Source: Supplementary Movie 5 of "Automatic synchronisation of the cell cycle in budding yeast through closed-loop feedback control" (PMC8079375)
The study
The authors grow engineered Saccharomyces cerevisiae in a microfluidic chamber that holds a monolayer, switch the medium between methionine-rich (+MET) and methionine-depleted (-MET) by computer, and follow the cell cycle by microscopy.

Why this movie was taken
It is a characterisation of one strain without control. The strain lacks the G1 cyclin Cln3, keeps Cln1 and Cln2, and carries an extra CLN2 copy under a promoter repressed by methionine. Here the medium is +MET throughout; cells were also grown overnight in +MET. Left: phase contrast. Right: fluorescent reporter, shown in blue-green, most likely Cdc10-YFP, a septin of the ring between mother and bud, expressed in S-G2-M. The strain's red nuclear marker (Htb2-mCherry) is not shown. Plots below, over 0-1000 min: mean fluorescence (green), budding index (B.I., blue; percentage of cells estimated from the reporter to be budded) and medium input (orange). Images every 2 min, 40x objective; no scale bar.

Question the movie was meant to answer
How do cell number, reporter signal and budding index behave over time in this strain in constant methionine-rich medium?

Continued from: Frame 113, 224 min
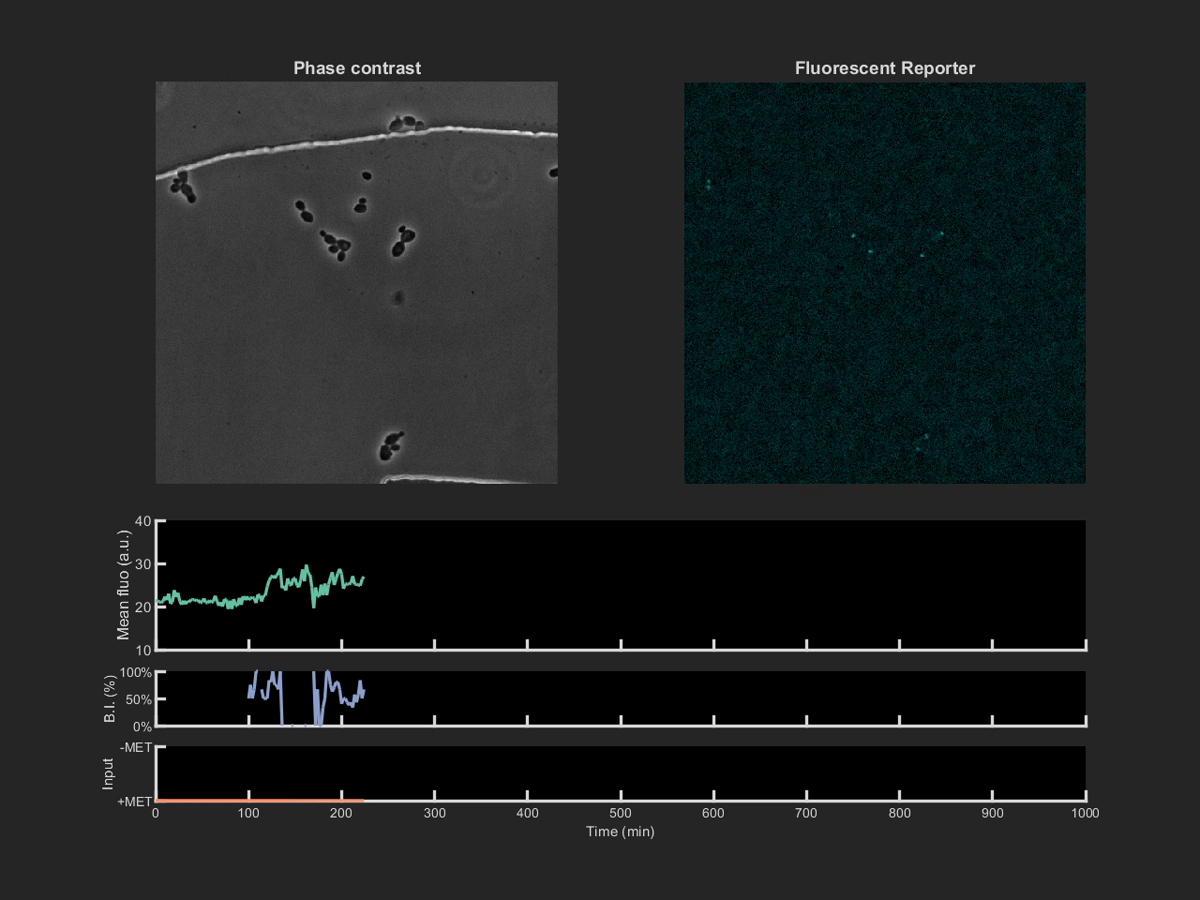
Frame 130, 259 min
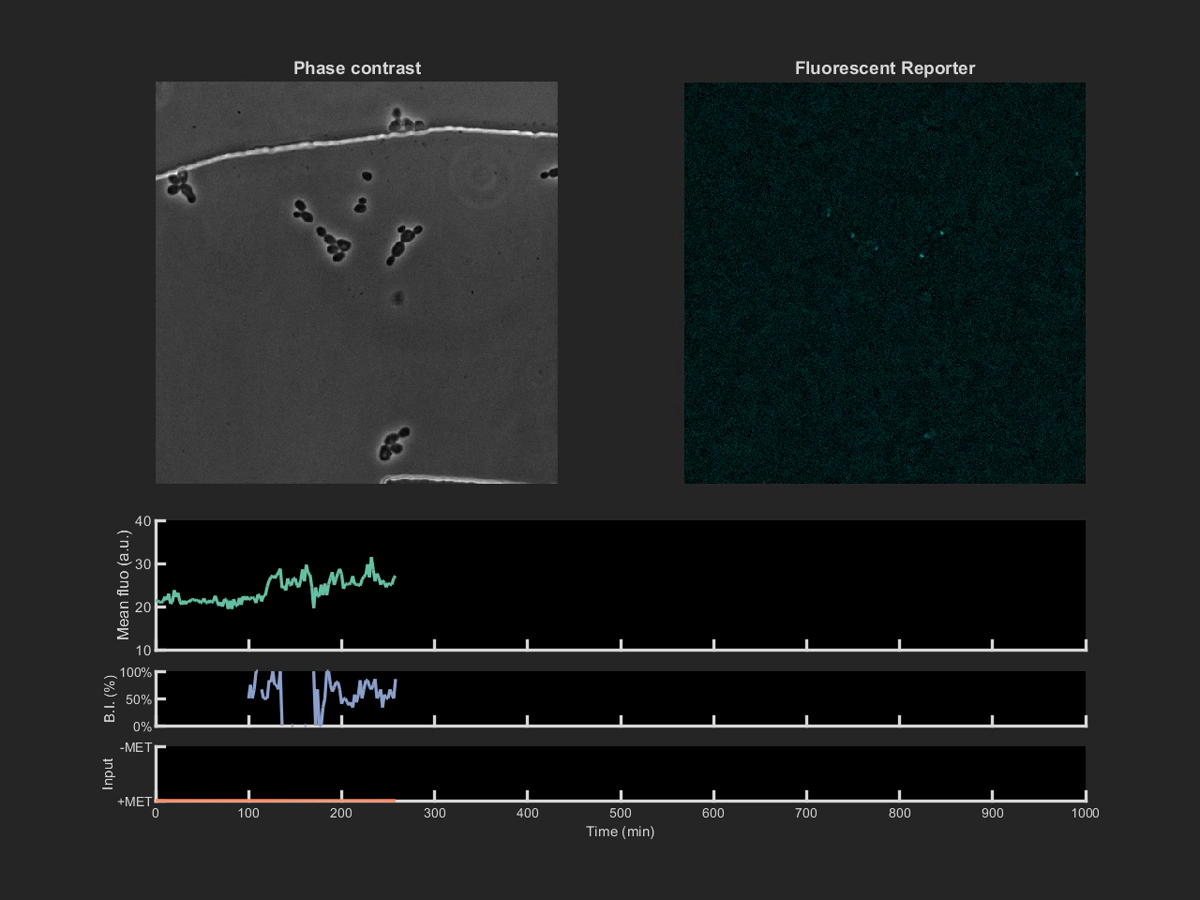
Most of the founder lineages are now growing buds from the rings laid down in the last interval, still without Cln3 and with the extra CLN2 presumably repressed. In the right-hand central cluster, the two cells that gained rings at 220-224 min now each carry an obvious bud, and both spots, probably Cdc10 rings, persist. This supports reading those spots as commitment to a new cycle after a short G1.

Other lineages are at different stages. The upper-left family loses both spots by about 257 min while spots elsewhere stay bright, as expected if its septins disassembled near division. The left founder, which separated from its daughter near 200 min, has a new bud and a fresh spot, so it has passed Start later. The lower-wall buds enlarge. The smallest single cell still has no bud, yet it has grown by about a fifth over the interval, so it is in a long G1 rather than arrested or dead. In the pair beside it, the collapsed larger cell stays inert.

Mean fluorescence spikes to about 31 near 232 min, then returns to 25-27 units, too briefly for a shared S-G2-M wave. Budding index, mostly 40-85%, has become more plausible for this mixed population, but remains jumpy.

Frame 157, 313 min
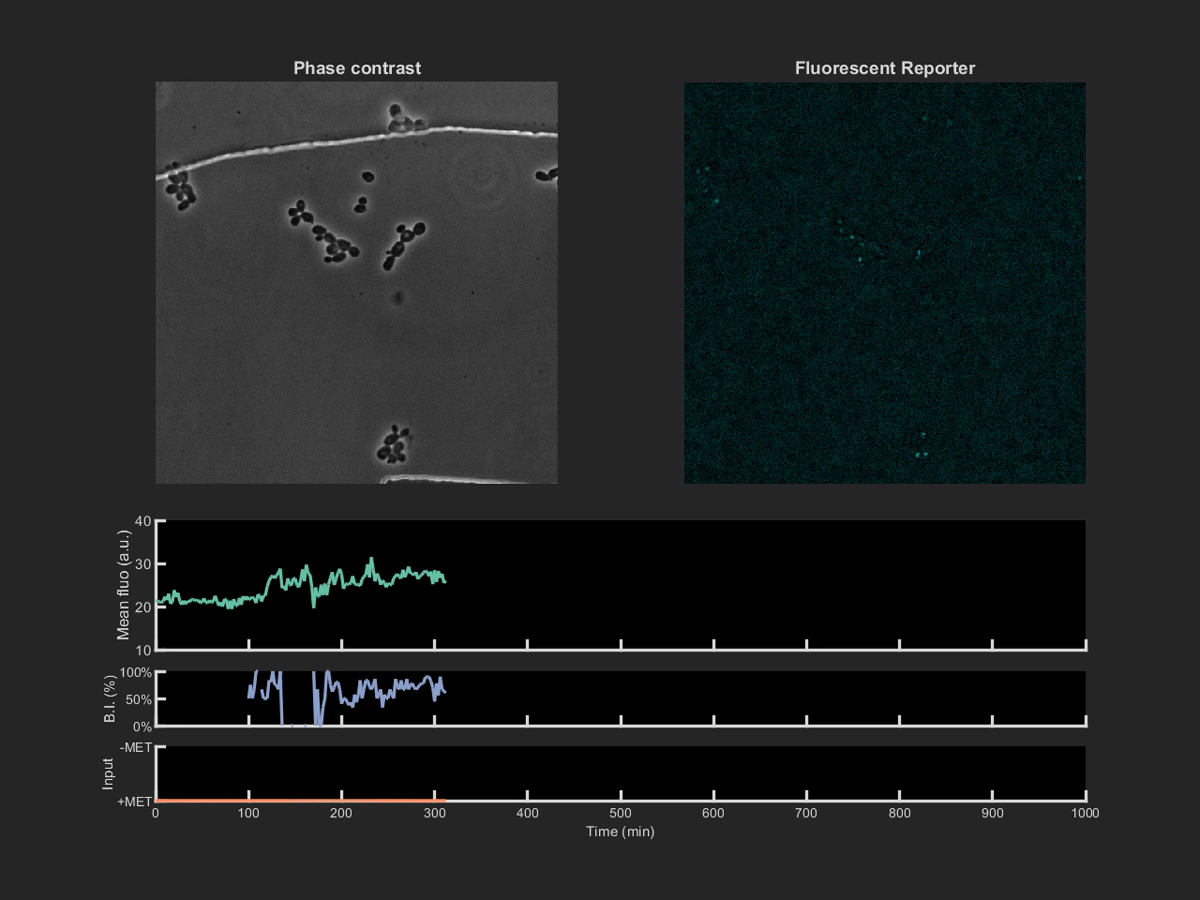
The lower-wall family has finished one round and begun another, so this strain keeps cycling in +MET without Cln3. Its earlier spots are gone by about 265 min, new ones appear from about 273-277, and three small buds emerge at about 283-289, on the founder and on two of its daughters. This order fits septin disassembly near division, followed by new Cdc10 rings and then buds. From bud to bud the founder's cycle takes about 80 min. Buds so close together suggest that mothers and daughters both have short G1 phases, probably because daughters are born large enough for native Cln1 and Cln2 to drive Start. One newborn does not take part: the daughter at the tip shrinks abruptly between 285 and 287 min and spills pale material, so it probably burst.

In the right-hand central cluster the upper spot is lost by about 289 min, the lower one stays, and a further bud forms. The upper-left family regains spots from about 265 min and pushes small buds across the upper boundary from about 293, so that boundary does not seal the chamber. The smallest single cell keeps enlarging, by about a third, without budding.

Mean fluorescence stays around 26-29 units. Budding index reaches about 90% but drops briefly near 45%, too fast for collective division.

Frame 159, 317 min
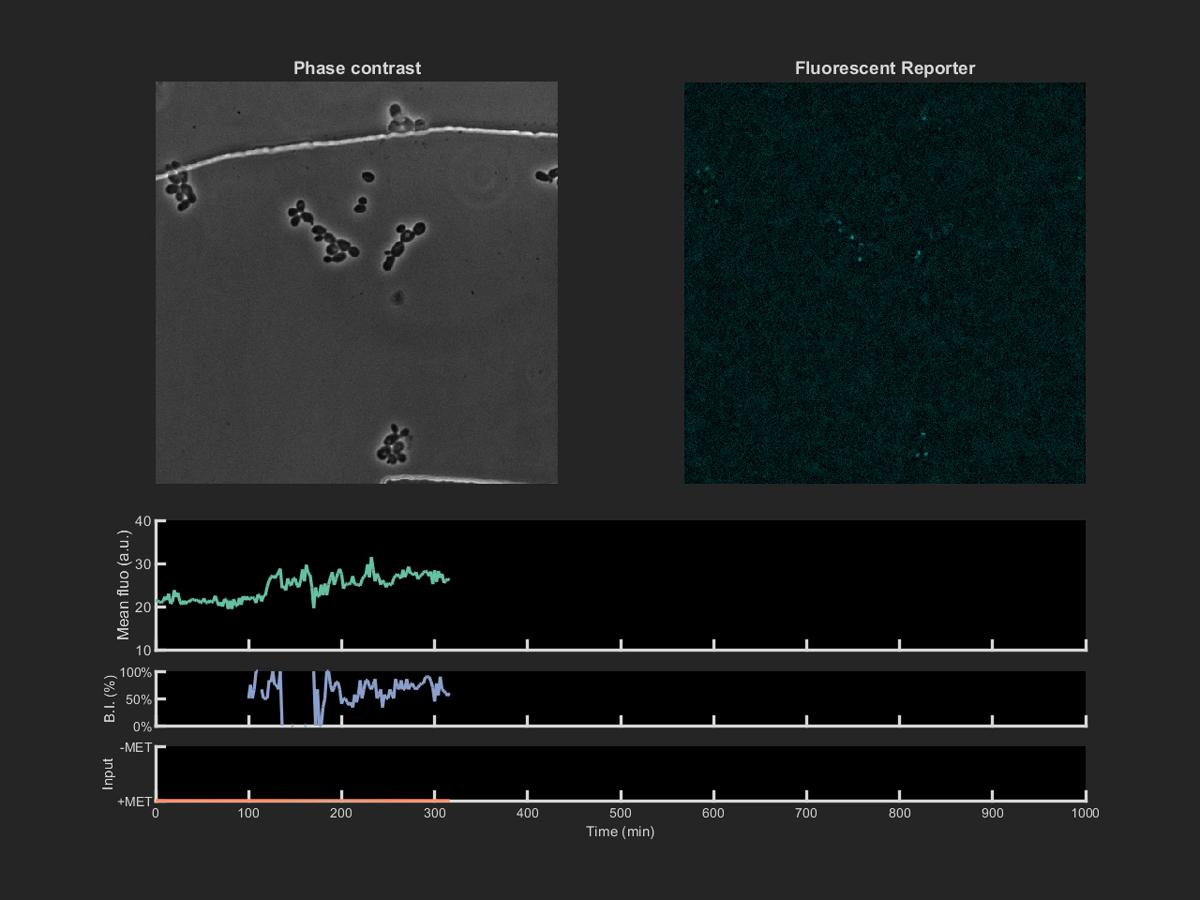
The families did not visibly change cell-cycle state over these 4 minutes: no new bud or separation is clear, and the same buds remain attached. The three spots in the lower-wall family stay beside its young buds, and those in the central and upper-left families also persist, as expected if Cdc10 rings hold at the neck throughout S-G2-M. A spot in the upper-wall family looks clearer, but it was already faintly present, so this is probably noise or focus rather than a new ring.

The reporter image goes almost black at 315 min, around a single bright point in cell-free medium, while mean fluorescence stays near 26 units. The spots are back 2 minutes later, so this is display scaling, not septin loss.

The budding index of about 60% fits families at different stages, with many cells past Start without Cln3 and with the extra CLN2 presumably still repressed.

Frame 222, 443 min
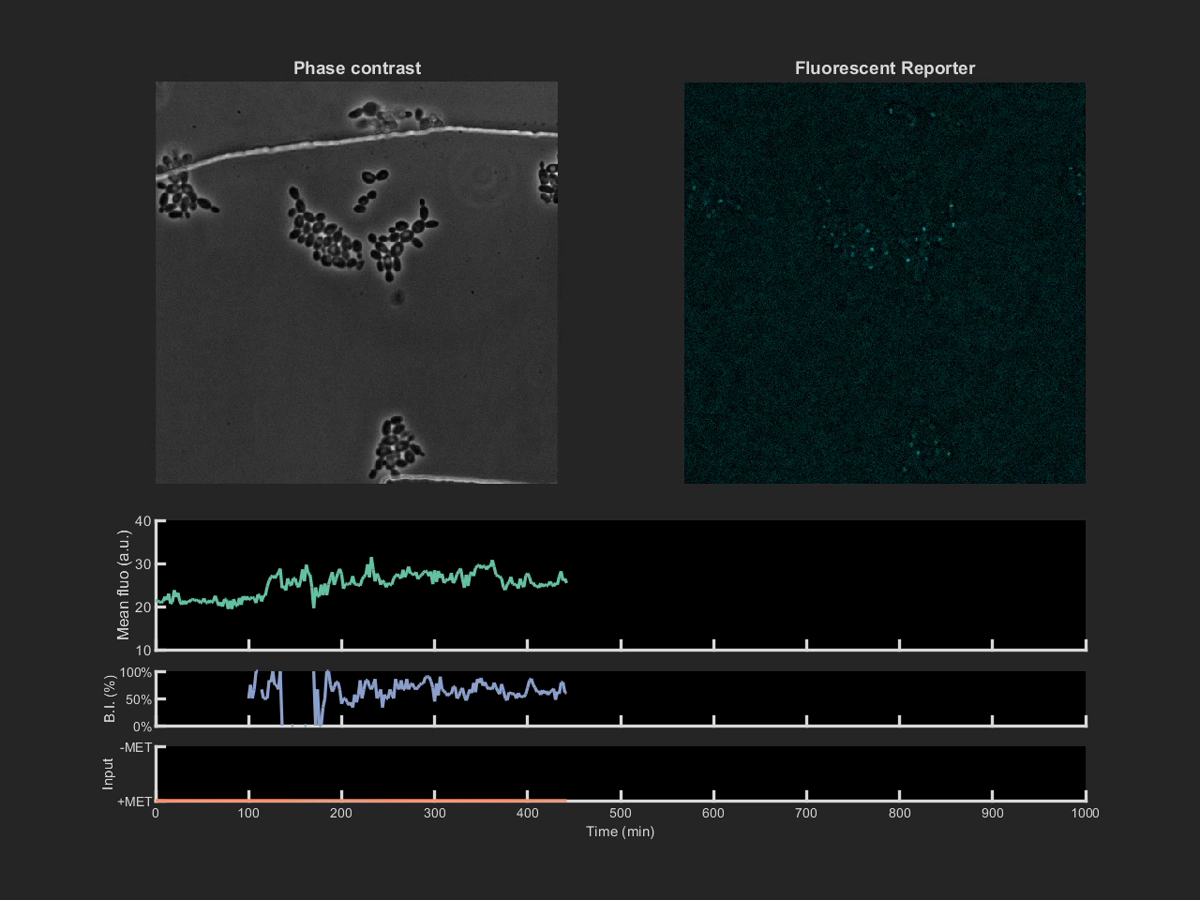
The families are now multiplying steadily: their covered area nearly doubles in these 126 minutes as buds grow to full size and bud again. That implies a population doubling time near 130 minutes, longer than the 80 min cycle of one founder, probably because daughters spend longer in G1 and some cells die or leave over the upper boundary. Even so, native Cln1 and Cln2 can probably sustain repeated rounds without Cln3 while the extra CLN2 stays repressed. In other work, cln3 mothers cycled in about 71 min and daughters in 94 (PMC4016136). Crowding has brought the two left central families together into one patch.

The latecomers finally pass Start. The smallest single cell, having grown about fivefold in projected area since the start, buds at about 360 min. In the pair beside it, the small partner buds at about 387 min, while the collapsed larger cell never does. That partner was therefore a separate daughter held in a long, probably size-limited G1, not a bud of the dead cell.

Reporter spots, probably Cdc10 rings, are scattered through every large family, as expected for unsynchronised cycling. Budding index holds around 50-85% with milder swings, partly because more cells are scored. Mean fluorescence reaches about 30 units near 360 min, then settles at 25-28 despite more cells, so it probably reflects a per-cell average or background rather than total Cdc10.

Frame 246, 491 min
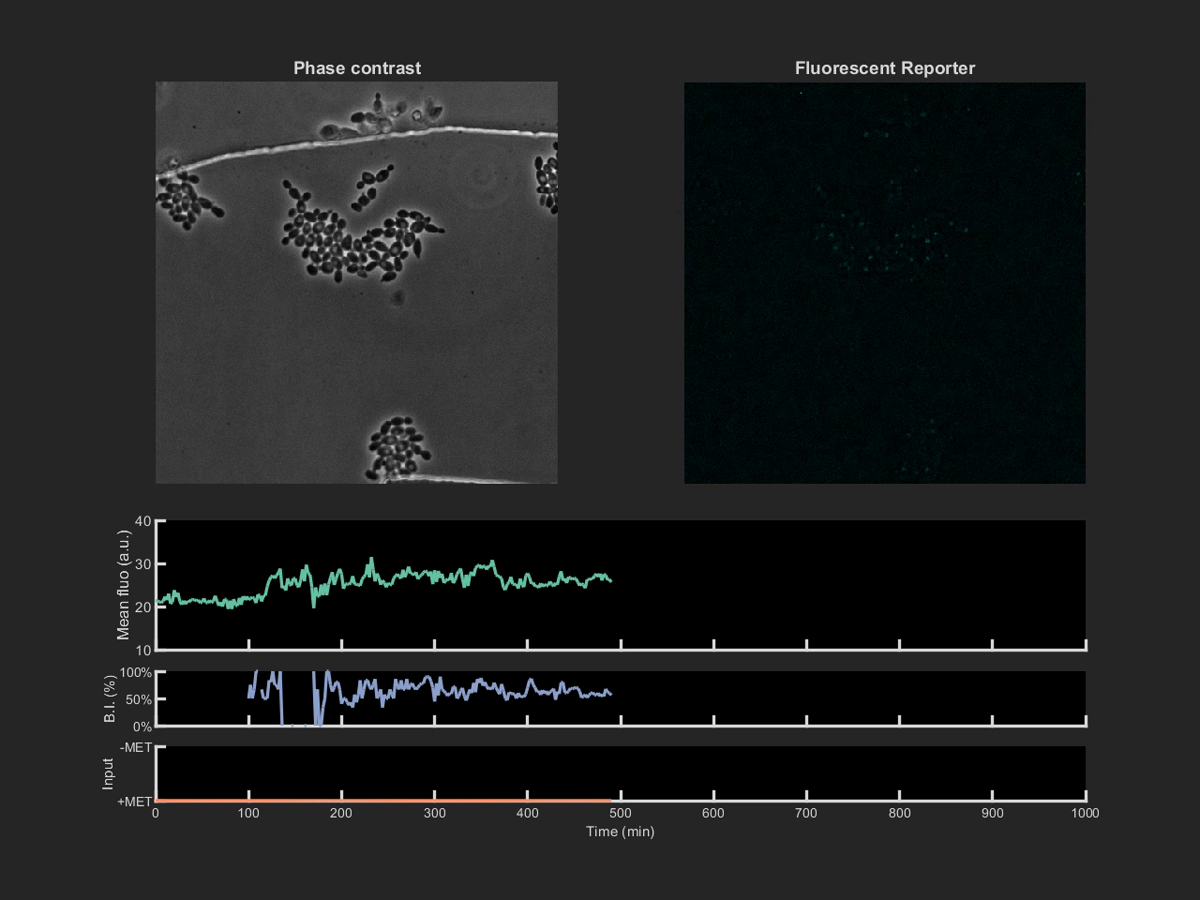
The families keep growing as an asynchronous population, now close to a steady mix of cycle stages. The central families have met as buds fill the gap between them, and the lower-wall family has rounded out with new cells. Covered area grows by about a third in 48 minutes, a doubling time near 115 minutes, again slower than a single founder's 80 min cycle, as expected if daughters need longer. The late-budding cell begins its second bud at about 458 min, nearly 100 minutes after its first, and the small partner beside it buds again near 490, so the latecomers now form a short chain and also cycle without Cln3.

Spots, probably Cdc10 rings, come and go at different sites; two adjacent cells beyond the upper wall show clear spots by 483 min and keep them, suggesting locally matched entry. The dim final reporter image is display scaling, because mean fluorescence stays near 25-28 units.

Budding index has narrowed to about 55-75% and ends near 60%. If cycle lengths are similar throughout, that implies cells spend roughly two-thirds of each cycle budded. G1 would then be fairly short, probably sustained by native Cln1 and Cln2 in large cells.

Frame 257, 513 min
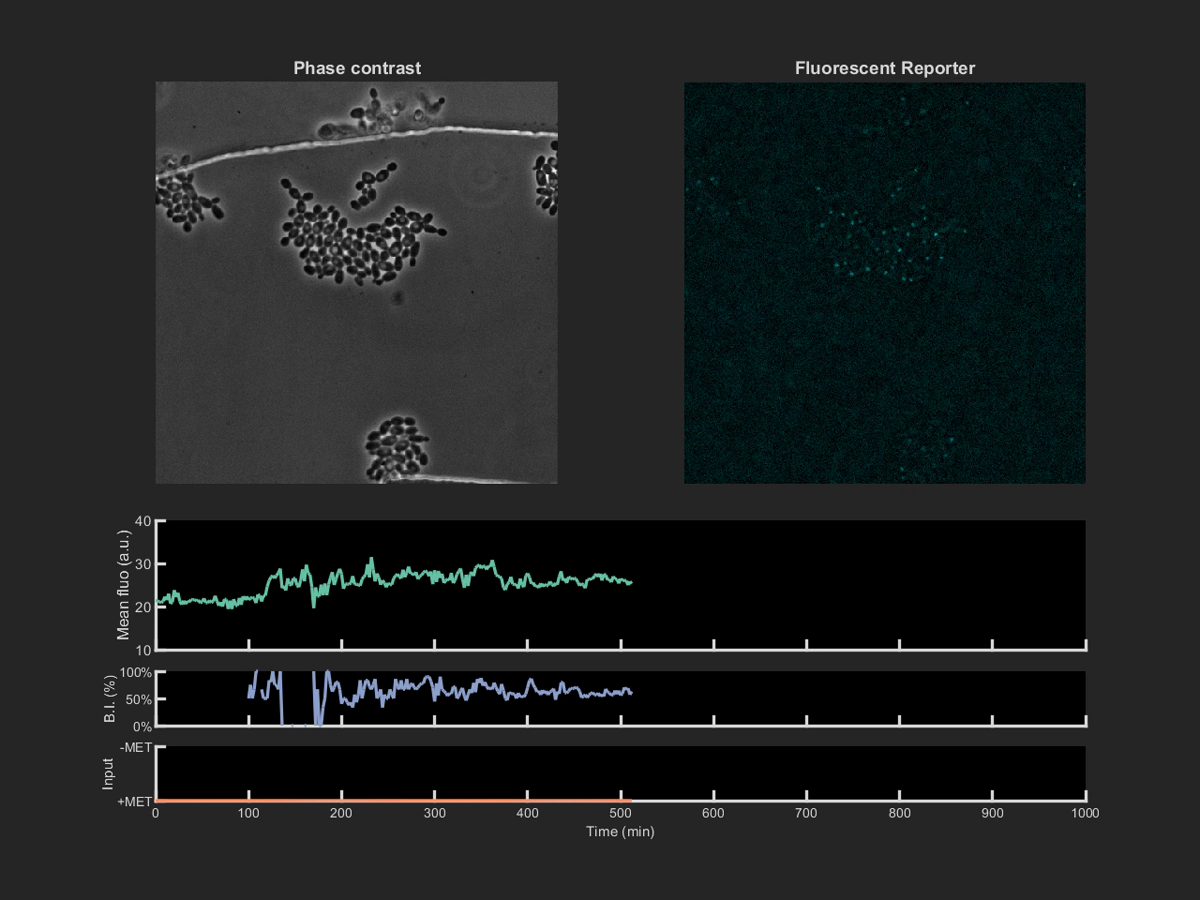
The families keep adding cells without a shared cell-cycle step. Buds enlarge around and within the merged central patch, packing it more tightly, and the lower-wall family and the chain of latecomers expand slightly. These 22 minutes are only about a quarter of the estimated cycle, so modest growth is expected.

Spots, probably Cdc10 rings, persist at many sites in the central patch, while the two adjacent upper-wall spots fade between about 501 and 513 min. Because other spots remain visible, this could be paired septin disassembly near division, consistent with the matched timing noted earlier. Those cells lie in a pale, poorly focused group, however, so focus loss is possible and no separation can be seen.

Budding index varies only between about 55 and 70%, and mean fluorescence stays near 25-27 units. Local coordination is therefore averaged out across families, as expected when Start is passed at different times, probably through native Cln1 and Cln2.

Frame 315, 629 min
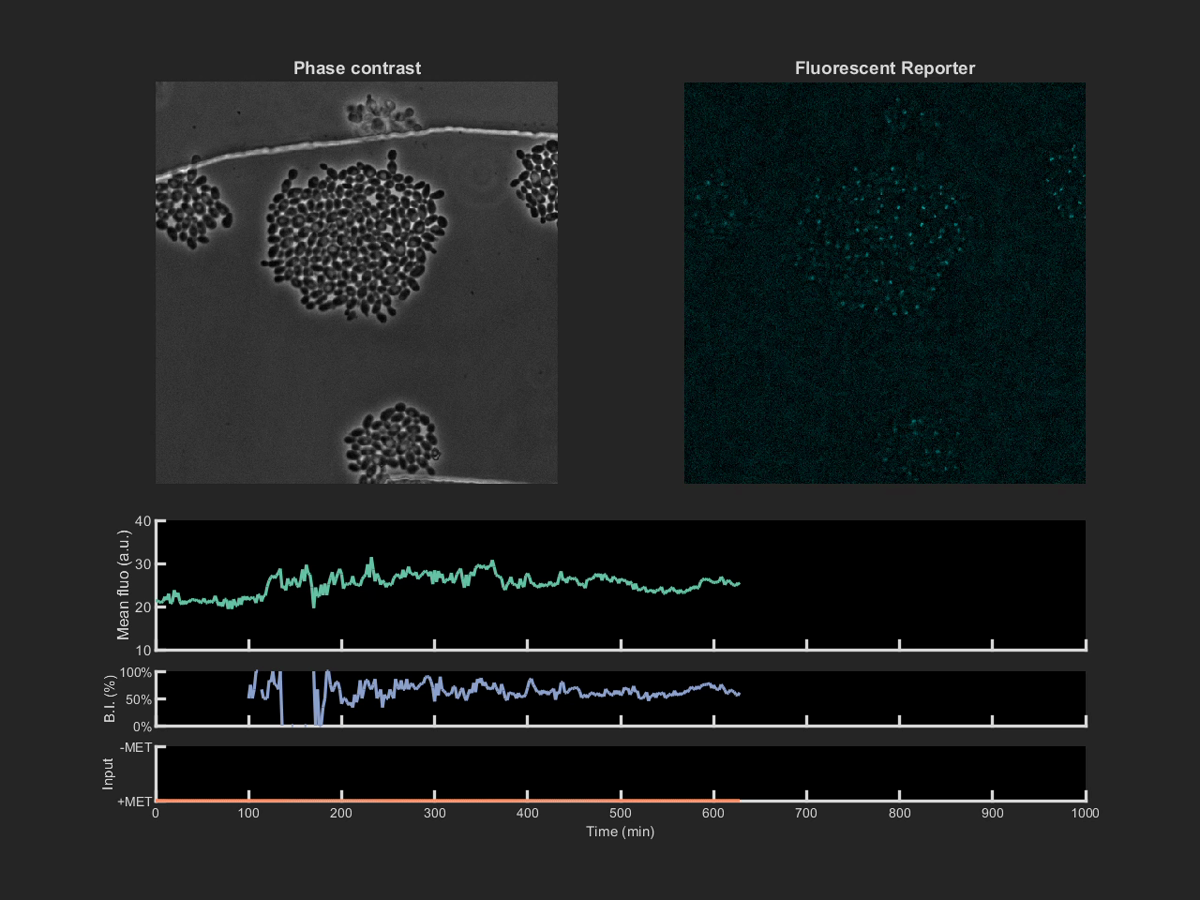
The families keep proliferating in +MET without Cln3: the central patch absorbs the latecomers' chain by about 571 min and then rounds into one packed colony, as expected when new buds push neighbours outward. It covers roughly twice its earlier area after 116 minutes, so the earlier 75-80 min cycle, taken from one family, probably runs fast for the population; daughters spending longer in G1 could explain this. The lower-wall family expands less, and one cell at its edge looks granular from about 551 min, probably dying. Some of the pale cells beyond the upper wall leave view, probably carried away by flow.

Budding index dips near 50% around 530 min, climbs to about 75-78% near 595, then returns to about 58%. Mean fluorescence also sags to about 23-24 units and recovers to 26. This slow, shared rise may be a modest excess of cells in S-G2-M, reflecting common ancestry, but both measures use the same reporter, so a focus change could mimic it.

